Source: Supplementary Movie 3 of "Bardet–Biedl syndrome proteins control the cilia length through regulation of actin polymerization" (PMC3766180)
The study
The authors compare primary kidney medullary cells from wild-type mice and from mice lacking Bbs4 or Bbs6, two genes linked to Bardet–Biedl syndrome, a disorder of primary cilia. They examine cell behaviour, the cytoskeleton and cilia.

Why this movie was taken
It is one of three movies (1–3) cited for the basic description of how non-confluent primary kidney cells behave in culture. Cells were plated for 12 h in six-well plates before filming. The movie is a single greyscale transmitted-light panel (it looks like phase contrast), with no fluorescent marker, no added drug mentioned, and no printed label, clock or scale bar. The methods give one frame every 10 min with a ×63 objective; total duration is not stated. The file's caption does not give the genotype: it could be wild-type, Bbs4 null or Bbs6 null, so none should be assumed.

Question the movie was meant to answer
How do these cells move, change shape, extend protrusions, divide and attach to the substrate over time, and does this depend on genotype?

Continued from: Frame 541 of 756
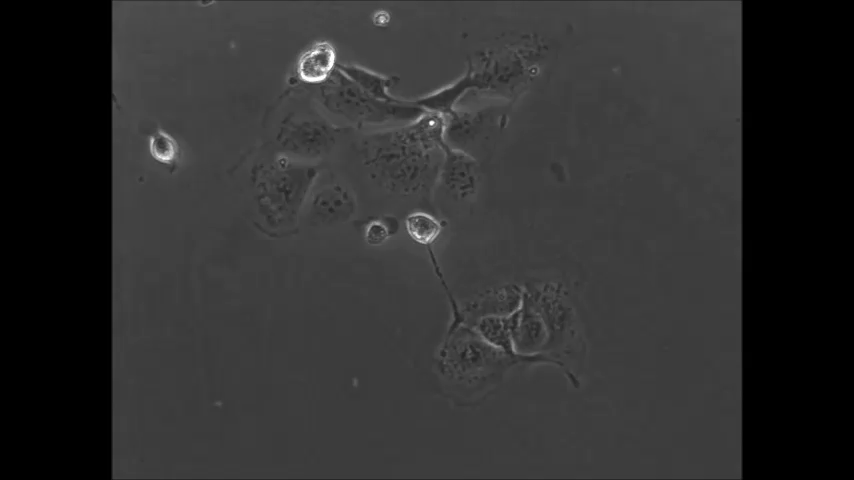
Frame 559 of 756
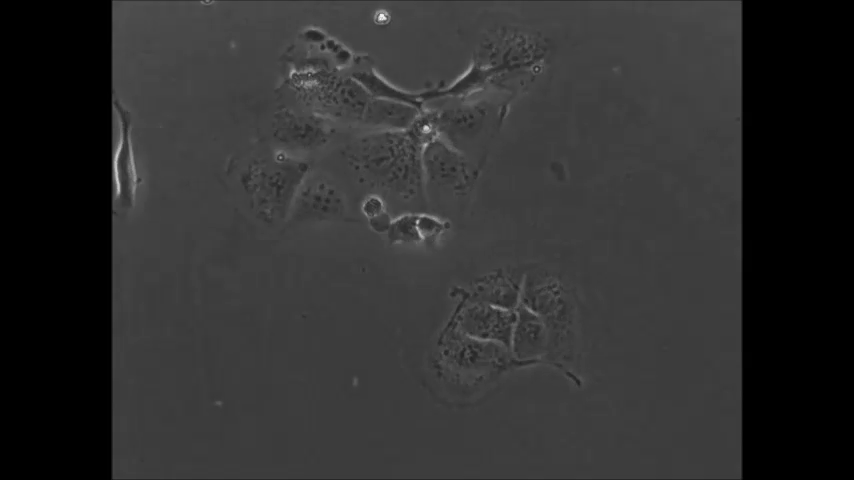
The bridging cell most likely divides and begins to regrip, favouring mitotic rounding over tension-driven detachment. Its sphere broadens into a lens by frame 547 and is notched by frame 553, then two less refractile, adjoining parts with a bright border between them spread ragged edges by frame 559. Its retained tether breaks between frames 547 and 553, and the stub shrinks back toward the outer cluster, so the cell loses this anchor as it divides.

The rounded upper cell blebs vigorously, as expected when contractile cortex detaches locally from the membrane, then abruptly flattens into a granular patch rimmed by dark, round bodies. Respreading, perhaps after an unresolved division, could explain this, but lysis is possible; continued motility would decide.

The lone cell re-elongates by frame 547, plants a foot and moves away to the field's border, so its rounding was not division and my idea of recoil toward the island is weakened. The star daughters withdraw their downward arm and form a smooth arch, probably under tension.

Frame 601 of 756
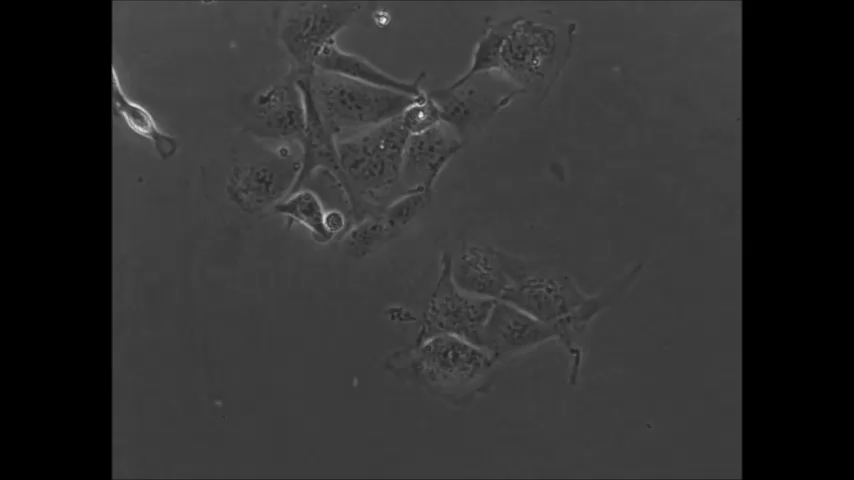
Regained substrate grip confirms two recent recoveries while the island's sheet loosens. The bridging cell's parts stay paired as lenses to frame 573, then elongate, and by frame 601 are two flat, granular cells along the island's lower edge, so its division now looks secure. The blebbing upper cell puts out a lamella by frame 573 and moves toward the upper border as a flat, granular cell; this motility rules out lysis. A narrow cell appears by frame 583 beside the lower part of its respread patch and stretches between the neighbours as curved gaps open. It could be a second daughter or a cell uncovered as the sheet parts, so division remains unproven.

The star daughters' shared arch sharpens into a V, then parts at its apex between frames 583 and 595, each daughter keeping its own attachments, as expected if tension outlasts the contact. A lower cell on the opposite side, still fairly flat at frame 594, contracts into a thick, concave-edged body: mitotic entry or tension-driven release are both possible.

The outer cluster holds together but trades its near four-way junction for a long diagonal border and pulls out pointed margins, suggesting neighbour exchange under tension. The lone cell repeatedly replants its foot, with little net travel.

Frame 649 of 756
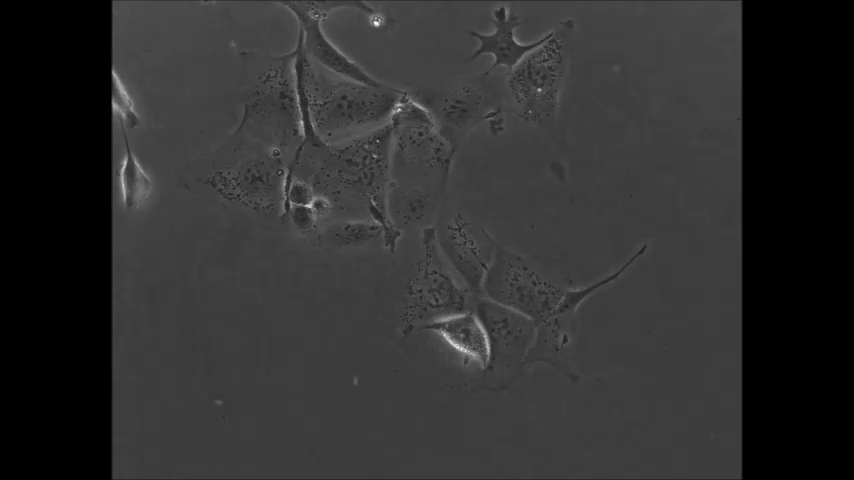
Mitosis explains the contracting cell at the island's lower side. It rounds fully by frame 617, elongates and constricts by frame 625, and is two equal spheres by frame 633. Both daughters then lose refractility as they flatten, but by frame 649 they remain small and paired, so respreading is incomplete. The small round body beside them stays unspread.

The narrow cell thins into a Y-shaped cable whose lower arms are drawn out, probably by tension between neighbours; one arm's end is left as an isolated dark strip as sheet cells spread alongside. The upper thick cell, probably a star daughter, loses its arm to the island by about frame 633 and puts out many spikes.

In the outer cluster, the lowest cell's margin thickens, then its broad lamella collapses between frames 641 and 649 into a refractile lens: mitotic entry or lost grip. The lone cell now appears as two bodies joined by a thread, possibly two cells. Granules sharpen in all cells together, probably through refocusing.

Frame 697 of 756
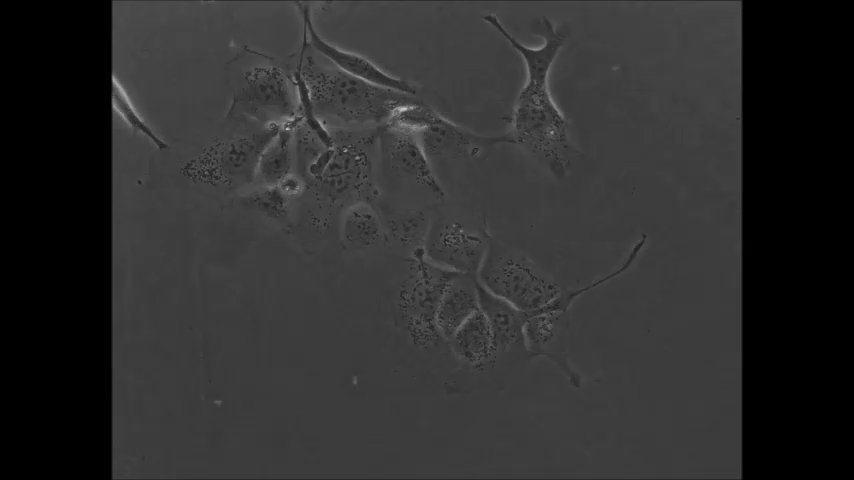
Cell division again ends in respreading, this time in the outer cluster. The lowest cell, whose lamella had collapsed, rounds up by frame 657 with pointed strands still holding two corners, is cut by a deep one-sided cleft at frame 667, is two adjoining bodies by frame 673, and by frame 697 two flat, granular cells share curved borders. Mitosis now explains the collapse better than lost grip. The island's lower daughters also flatten, one more slowly between bright, possibly compressing borders; the round body beside them still does not spread.

The Y-shaped cable loses one arm by frame 673. Its other arm lines up with the strip I called isolated, so they were probably still connected; this strand then shortens to a looped stub by frame 697, as expected if its far anchor releases under tension.

The spiky cell withdraws most spikes, lies across its granular neighbour and lengthens into two arms, while a flat island cell beside the compact mound keeps hold of that neighbour through a strap that thins as they draw apart. The lone pair is reduced to one spindle, its partner having retracted or left the field.

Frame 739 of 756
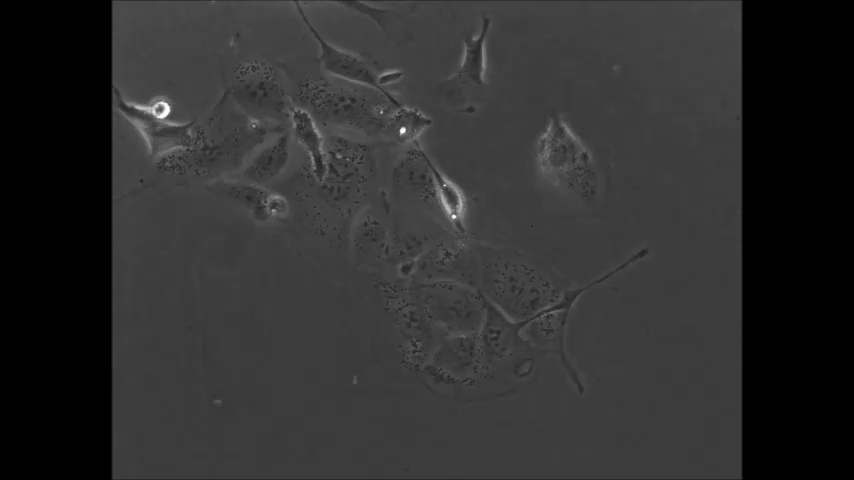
Long-inactive cells now gain contacts while stretched links fail. The lone spindle, anchored with little net travel for so long, moves from the field's border after frame 718 and by frame 732 reaches the island's outlying granular cell. There it spreads into a concave-edged star, probably tensed between new adhesions. A refractile sphere travels with it; this could be its missing partner, rounded for mitosis or dying, since no daughters appear.

The strap from the granular cell to the island breaks by frame 703, leaving a stub. That cell then draws its last contact with its two-armed neighbour into a thread at frame 715, parts from it by frame 721 and becomes a compact, thin-margined solitary cell. The cable cell also loses its upper tether and shortens into a thick, knobbly rod, so it was probably held stretched by its ends.

The outer cluster's borders dim as its cells flatten, and a broad, thin lamella advances into open space, supporting firm daughter respreading. Along the island's edge, the flat cell that had held the strap retracts beside the compact mound, narrows into a dark, concave-edged lens by frame 733 and thickens into a refractile spindle by frame 739, so mitotic entry or recoil after the strap failed could drive its contraction.

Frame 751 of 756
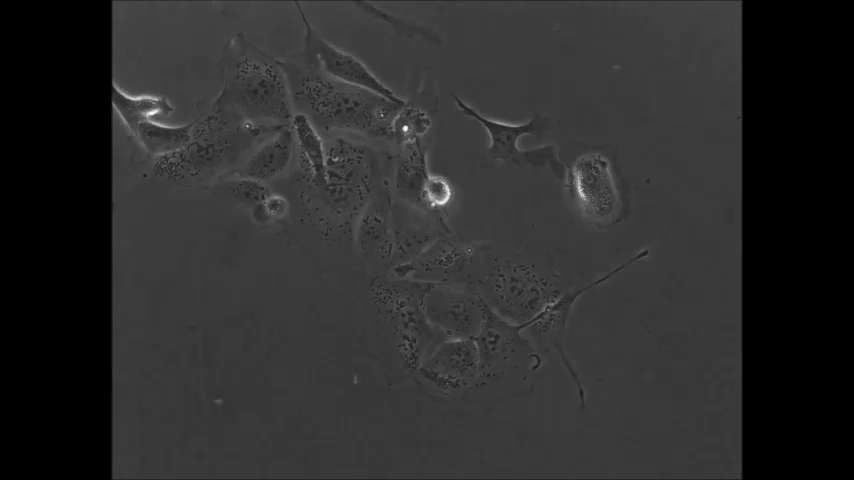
Another edge cell rounds up while migrating cells rebuild contacts. The refractile spindle along the island's free edge thickens by frame 745 and is a bright sphere by frame 751, with thin strands still leading away from both ends. Actomyosin contraction with adhesion loss probably drives this; it fits mitotic entry, but no cleavage has appeared, so detachment remains possible.

The slender two-armed cell turns down from the upper border, trailing a drawn-out tail, then spreads a thin lamella whose tip reaches the margin of the granular solitary cell, so their separation was probably temporary. The granular cell forms a taut concave edge by frame 745, then contracts into a thick oval within a broad, thin margin, retaining grip at its rim.

The sphere beside the tensed star cell flattens into a lobed, elongated body, which makes death less likely; no daughters are resolved, so mitosis is unsupported. The outer cluster stays spread and joined, with its curved borders showing more sharply.

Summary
These kidney cells balance adhesion to the substrate and to each other against probable actomyosin tension. The file holds each of its 126 pictures for six frames, so at one picture per 10 min the movie lasts about 21 h. An island of about ten cells (frame 1) lost edge cells, then closed into a sheet as cells spread into its central bay and a binucleate wanderer briefly rejoined (frames 205–241, about 6–7 h). The sheet reopened by frame 337 (9 h), as cells traded neighbours and drew links into tails that broke. Dividing cells rounded, split and respread: clearly the upper island cell (127–169), the outer-edge cell (362–397), the star cell (505–523) and a lower cell (601–697), and very probably the first edge cell (85–139), the bridging cell (523–601) and the cluster's lowest cell (643–697). At the outer edge, two joined cells lost almost all grip by frame 493 (14 h) and respread by frame 541 as four cells, so both probably divided. By frame 751 (21 h), a larger, looser assembly of island, cluster and tensed migrators remained, with one edge cell newly rounded and its fate unresolved.

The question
Partly answered. The movie shows clearly how these non-confluent cells behave: lamellae advance (frames 154–169), tails and tethers stretch and break (139–154, 697–721), solitary cells reverse or rejoin (205–241, 718–751), and cells round, cleave and respread (343–397, 493–523, 595–697). Attachment is dynamic and often reversible (487–541). The repeated rounding and loss of contacts includes much ordinary cell division; whether the rest is normal for sparse primary cells or altered by a mutation cannot be told from one movie. Dependence on genotype is not answered at all, because the genotype is unstated and no comparison is shown. Cilia, actin and adhesions are not resolved, so the mechanisms remain inferred.

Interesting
First, the step from flat cell to cleft was steady, about 30–50 min in six cells (121–151, 343–367, 493–511, 523–553, 595–625, 637–667), whether or not anchors were kept. This suggests that the mitotic programme, not local grip, sets the pace. One cell differed: it stayed refractile and blebbing for about an hour (517–553) and flattened without a resolved cleavage. The difference is clear; its cause, such as a failed division or an unstable cortex, is not. Labelled histones and tubulin, filmed across genotypes, would show it.

Second, the star cell kept two side arms while round, and its daughters respread along them (505–523). In human breast epithelial cells, retraction fibres guide spindle position and daughter respreading (PMC7614879). I am moderately confident the same happens here, from one cell; the bridging cell instead lost its tether (547–553). Micropatterned adhesion, or laser-cutting one arm, would test this.

Third, two neighbours rounded within about 10–20 min of each other, lost nearly all substrate grip, stayed together and recovered as four joined cells (469–541). In other cells mitosis weakens matrix adhesion and strengthens adhesion to neighbours (PMC10104879), which could explain why they let go yet kept contact. The doubling is well supported, although no furrow was resolved; that contact protected them is a guess. Nuclear markers, with cadherins or β1 integrin blocked, would test it.

